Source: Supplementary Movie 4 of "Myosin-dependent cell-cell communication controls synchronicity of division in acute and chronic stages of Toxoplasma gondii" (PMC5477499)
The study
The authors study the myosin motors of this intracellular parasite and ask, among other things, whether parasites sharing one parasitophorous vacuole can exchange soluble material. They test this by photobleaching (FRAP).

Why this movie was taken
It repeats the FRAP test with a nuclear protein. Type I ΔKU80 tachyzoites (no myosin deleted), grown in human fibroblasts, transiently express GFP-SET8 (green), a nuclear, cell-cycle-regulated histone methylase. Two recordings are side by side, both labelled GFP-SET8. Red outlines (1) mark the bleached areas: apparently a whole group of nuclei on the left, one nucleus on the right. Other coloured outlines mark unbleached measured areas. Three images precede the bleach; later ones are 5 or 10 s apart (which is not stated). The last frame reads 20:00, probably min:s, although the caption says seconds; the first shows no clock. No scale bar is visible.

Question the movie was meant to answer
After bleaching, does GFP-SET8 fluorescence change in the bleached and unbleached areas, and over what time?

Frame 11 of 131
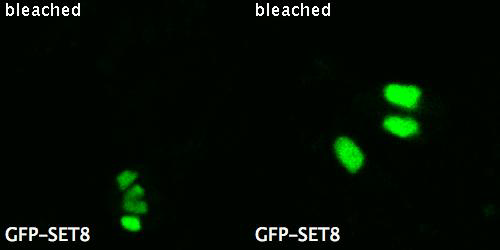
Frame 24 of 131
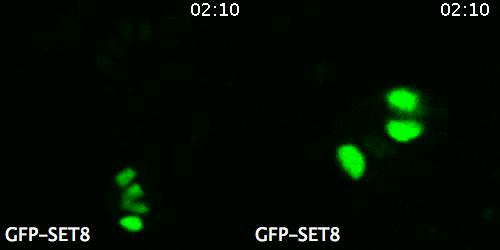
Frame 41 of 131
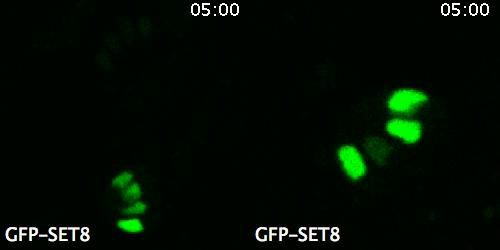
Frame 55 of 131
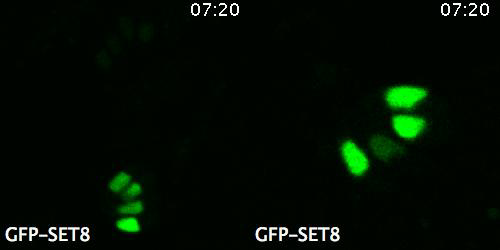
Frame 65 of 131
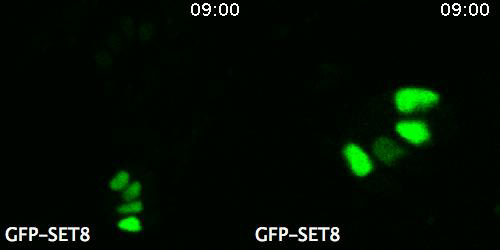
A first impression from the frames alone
A nuclear protein refills one bleached parasite over many minutes only where bright sisters remain. Frames: the target goes dark at frame 11, is faintly visible by about 01:30, is a distinct oval by 05:00 and is still rising slowly at 20:00, when it remains well below its sisters. The wholly bleached vacuole stays barely visible. Knowledge: sisters can share soluble protein through the residual body. Inference: GFP-SET8 probably leaves donor nuclei, crosses shared cytoplasm and is imported by the sister, so a nuclear regulator need not be private to one parasite. The even filling, without a bright rim, suggests that the slow step is chromatin release, export or import rather than mixing inside the nucleus. Stronger synthesis in the right-hand parasites is not excluded.

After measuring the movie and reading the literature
Bleached nucleus slowly refills beside bright sister parasites
In the one case filmed, a bleached parasite nucleus beside three bright sisters regained roughly 40% of its glow in 20 minutes, while four nuclei in one wholly bleached vacuole regained only about 5%; the source paper already plots and explains this.

Toxoplasma parasites sharing a vacuole stay joined through a residual body, and soluble GFP passes between them. This movie asks whether a nuclear methylase, GFP-SET8, does so too.

First, what is missing. For SET8 there is one singly bleached nucleus and one wholly bleached vacuole, with no connection-deficient mutant, no translation block and unmatched brightness. These tests cannot be run on the files.

The observation holds for that sample. In 1 of 1 cases the bleached nucleus climbs from near zero to about 45% of its displayed starting level by 20 min, and it is still rising at 1.4% per minute in the last five minutes. The authors' own plot gives about 40%. In the wholly bleached vacuole 0 of 4 nuclei exceeds 6.3%; that small recovery comes early and is flat after 10 min. The target is a separate oval, brightest in its own centre, so neighbour blur does not explain it.

Transfer from the sisters is the best explanation, at about 85%. One result goes against it: the sisters' summed signal does not fall during the first seven minutes, when the target fills fastest, and later falls by more than the target gains. One sister in the authors' plot also rises at first. Clipped pixels, shape changes and focus drift make these sums unreliable, so they neither prove nor refute transfer. Support comes from soluble protein: in Movie 1 a bleached parasite refills as a sister dims while a wholly bleached vacuole stays at background, and in Movie 3 one MyoI-KO and one MyoJ-KO vacuole do not refill. That SET8 uses the same route is inference.

New synthesis is less likely, because the wholly bleached vacuole plateaus while the target keeps rising. That control is imperfect: its bleach box covered cytoplasm which the single-nucleus oval spared. Some refill may come from the target's own cytoplasm, though the haze there is only a few levels.

The even filling is real. It fits slow release or transport with fast mixing inside the nucleus, but at one image per 10 s with optical blur it cannot separate chromatin release, export and import.

The main finding is not new. The text reports recovery in 5-20 min in contrast to the control vacuole and attributes it to diffusion, not neo-synthesis; Figure 6h plots these same recordings; the reviewer response explains the slowness by nuclear shuttling. Supplementary Figure 5 covers soluble protein only. Nearest other papers describe soluble reporters. The finding is already reported and explained, so I score it low.

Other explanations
1. New synthesis or GFP maturation, stronger on the right: about 8%. For: no translation block, unmatched expression, and no donor fall in the first 7 min. Against: whole-bleached recovery is flat after 10 min while the target still rises; the authors' soluble-GFP whole bleach also stays dark.
2. Import from the target's own cytoplasm: minor contributor, under 5% as main source. For: the right oval spared cytoplasm that the left box bleached, so the left is an imperfect control; it could also explain early filling without donor loss. Against: non-nuclear haze is only about 3-5 levels, blur included; at an assumed several nuclear volumes it gives perhaps 20-30 of 110 levels.
3. Reversible bleaching or residual import: likely cause of the early 5% on the left (inference), too small for the right.
4. Drift, focus or neighbour blur: under 2%; the target is a tracked separate oval, brightest at its own centre.

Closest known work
PMC5477499 (source; opened by passages and figures): same recordings, same contrast, same conclusion and same shuttling explanation. Nothing of the main finding is left as new; only the even-filling remark is extra.
PMC6372287 (opened by passages): FRM3-dependent GFP exchange, plateau about 1 min, whole-vacuole bleach without recovery over 3 min; no SET8 hit.
PMC5375643 (opened by passages): actin-dependent YFP/GFP exchange, recovery from 20 s; no SET8 hit.
PMC6785269 (opened by passages): mCherry FRAP; without CAP the rapid transfer comes mainly from one neighbour; no SET8 hit.

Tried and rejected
Mass balance between sisters and target: first looked matched (loss 61,000, gain 66,000), but by time windows donors do not fall for 7 min and then lose more than the target gains; dropped as evidence of conservation. Zero recovery in the left vacuole: rejected, it regains about 5% and then plateaus. Bright rim: none. Own-cytoplasm supply: too small as sole source, but not excluded as part. Frozen frames: no consecutive repeats. Four searches that could have found nuclear-protein exchange or the earlier TgSET8 paper gave no further case; the earlier TgSET8 paper was not found or opened.

